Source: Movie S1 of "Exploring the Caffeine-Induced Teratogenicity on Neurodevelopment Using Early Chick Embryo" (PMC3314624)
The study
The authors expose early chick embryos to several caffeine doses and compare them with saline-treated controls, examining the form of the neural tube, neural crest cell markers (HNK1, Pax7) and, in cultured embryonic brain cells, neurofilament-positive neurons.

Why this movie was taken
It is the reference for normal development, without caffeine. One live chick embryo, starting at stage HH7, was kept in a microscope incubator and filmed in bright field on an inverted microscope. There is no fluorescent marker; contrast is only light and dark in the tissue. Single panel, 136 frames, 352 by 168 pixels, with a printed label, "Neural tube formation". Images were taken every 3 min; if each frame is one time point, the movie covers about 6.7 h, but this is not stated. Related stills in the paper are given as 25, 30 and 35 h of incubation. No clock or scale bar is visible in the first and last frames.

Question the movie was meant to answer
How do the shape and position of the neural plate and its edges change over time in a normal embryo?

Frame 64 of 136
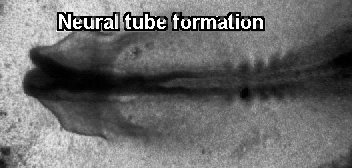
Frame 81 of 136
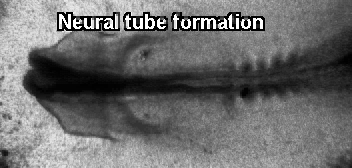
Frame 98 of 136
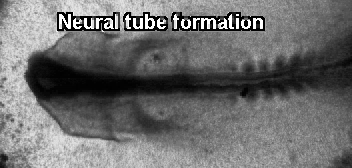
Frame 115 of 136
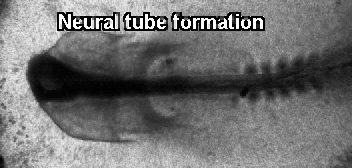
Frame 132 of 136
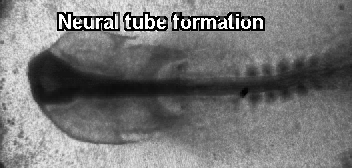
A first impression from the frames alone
Closure switches from a slow tailward zip to a nearly simultaneous loss of a long slit. Seen: the parting point creeps tailward through frames 1-81, with a short stall around 64-74. A thin slit several somite lengths long is then lost along most of its length between about frames 97 and 107. A midline line lasts longer between the somites. Established: live imaging of other chick embryos reports cranial zippering, a hindbrain pause and spinal buttoning (PMC13680966). Inference: this embryo may show that switch just ahead of the first somites. A groove narrowing evenly below the resolution limit would look the same.

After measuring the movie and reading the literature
Chick hindbrain slit fades along its length together
In the one normal chick embryo filmed, the closing brain tube zips tailward to the hindbrain, and about half a millimetre of narrow slit ahead of the zip then fades at nearly the same time along its length, which fits a closing pattern already described in chick.

Two things cannot be tested here. At about 7 um per pixel the movie does not show when the folds touch, and there is one embryo, so every count below is of positions in a single event.

In chick embryos the brain folds meet first at the midbrain and close tailward like a zip; further back they are known to close differently. The first reader suspected this movie catches the change.

The change in pattern is there. The parting point moved tailward at about 0.5-0.6 px per frame, then at 1.45-2.16 from about frame 75. Ahead of it lay a thin slit of about 74 px, roughly half a millimetre. Between 30 and 37 of 38 positions, depending on threshold, lost the slit before that zip could have reached them, and 28-31 of 38 by at least five frames. Loss showed no tailward order: the slope was -0.05 to +0.05 frame per px. When I made a slit close as a zip on the same background, the measure returned 0.49-0.57. Raw brightness fell by half in frames 99-108 at 18 of 19 positions. Contrast loss ran on to about 120, so the reader's 97-107 catches the middle, not the end.

Several results went against the fuller story. The stall is weak: frames 65-75 are mostly no slower than frames 31-61. The zip's speed depends on the measure, and brightness is already falling in step over x=186-204. The count of positions ahead of the zip is inflated in one control. The contrast measure sees only one fold edge. An apparent early closing at x=232 also appears in the even-closing control, so it is background. Another near the somites at x=264 is earlier than in the control but very faint, and I now put true contact there at about one in three.

A switch of mechanism is not shown. The folds narrowed no faster in the slit than further forward, and near-parallel edges drawing together evenly fade together.

Fig. 1 of the source, the only figure tied to this movie, skips the event; the other figures and supplementary figures do not time closure. A chick live-imaging study, PMC13680966, already describes a hindbrain pause and a separate gap closing by sideways fold motion in 30-55 min. This is most likely an unremarked bright-field view of that gap. What is left is the speed-up, which may be geometry. Optical sections with a membrane label would decide when the folds touch.

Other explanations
(a) Even narrowing of near-parallel edges, with no change of mechanism. FOR: steady narrowing, nearly even width along x, half-fall 99-108 at 18 of 19 positions. AGAINST: nothing here excludes it, and it is compatible with the best explanation. Likelihood 0.65 as the direct cause of the simultaneous fading.
(b) Slit still open but below resolution (~2 px, ~15 um). FOR: widths are ~2 px at loss. AGAINST: nothing here. Likelihood 0.4 for part of the length.
(c) One continuous zip at the earlier speed. FOR: up to 8 of 38 positions do not precede it, and the ahead-of-zip count is biased. AGAINST: slope about zero against 0.49-0.57 in the zip control. Likelihood 0.05.
(d) Focus, brightness or splice artefact. FOR: loss is measured against one fold edge only. AGAINST: checks, and raw brightness agrees. Likelihood 0.05.
(e) Local early-loss sites caused by somites or debris. FOR: the control reproduces x=232; both sites lie on dark somite-like bands. AGAINST: the x=264 lead exceeds the donor-200 control. Likelihood 0.9 for x=232, 0.6 for x=264.

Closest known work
PMC13680966 (opened), nearest: live chick imaging, n=5. SAME: cranial zip pausing in the hindbrain, a separate gap bounded at the first somite pair (3 of 4 embryos; third pair in one), closing by lateral fold motion in 30-55 min, nearly simultaneous spinal buttons. DIFFERENT: contacts resolved there; here 1 bright-field embryo, no resolved contact. LEFT AS NEW: only a zip speed-up of ~3x. It cites van Straaten 1993 and 1996 (not opened).
PMC11525178 (opened in part): forces in the chick rhombocervical neuropore; separates apposition from zippering and measures zippering rate, so the speed may be covered there.
PMC8126771 (opened in part): mouse hindbrain gap closed by two zips, no buttoning.
PMC9823106 (opened in part): chick time-lapse stiffness, not closure order.

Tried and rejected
Two ridge trackers lost the slit and were replaced by a fixed path. Painted synthetic slits failed as a control and were replaced by transplanted real dynamics, which worked. Lower-flank contrast was uninformative. A clear stall at 64-74 was claimed in my first draft and is withdrawn, as is the second early-loss site at x=232. Posterior acceleration of narrowing was not found. The a check script stopped at threshold 12 after the values used were printed.

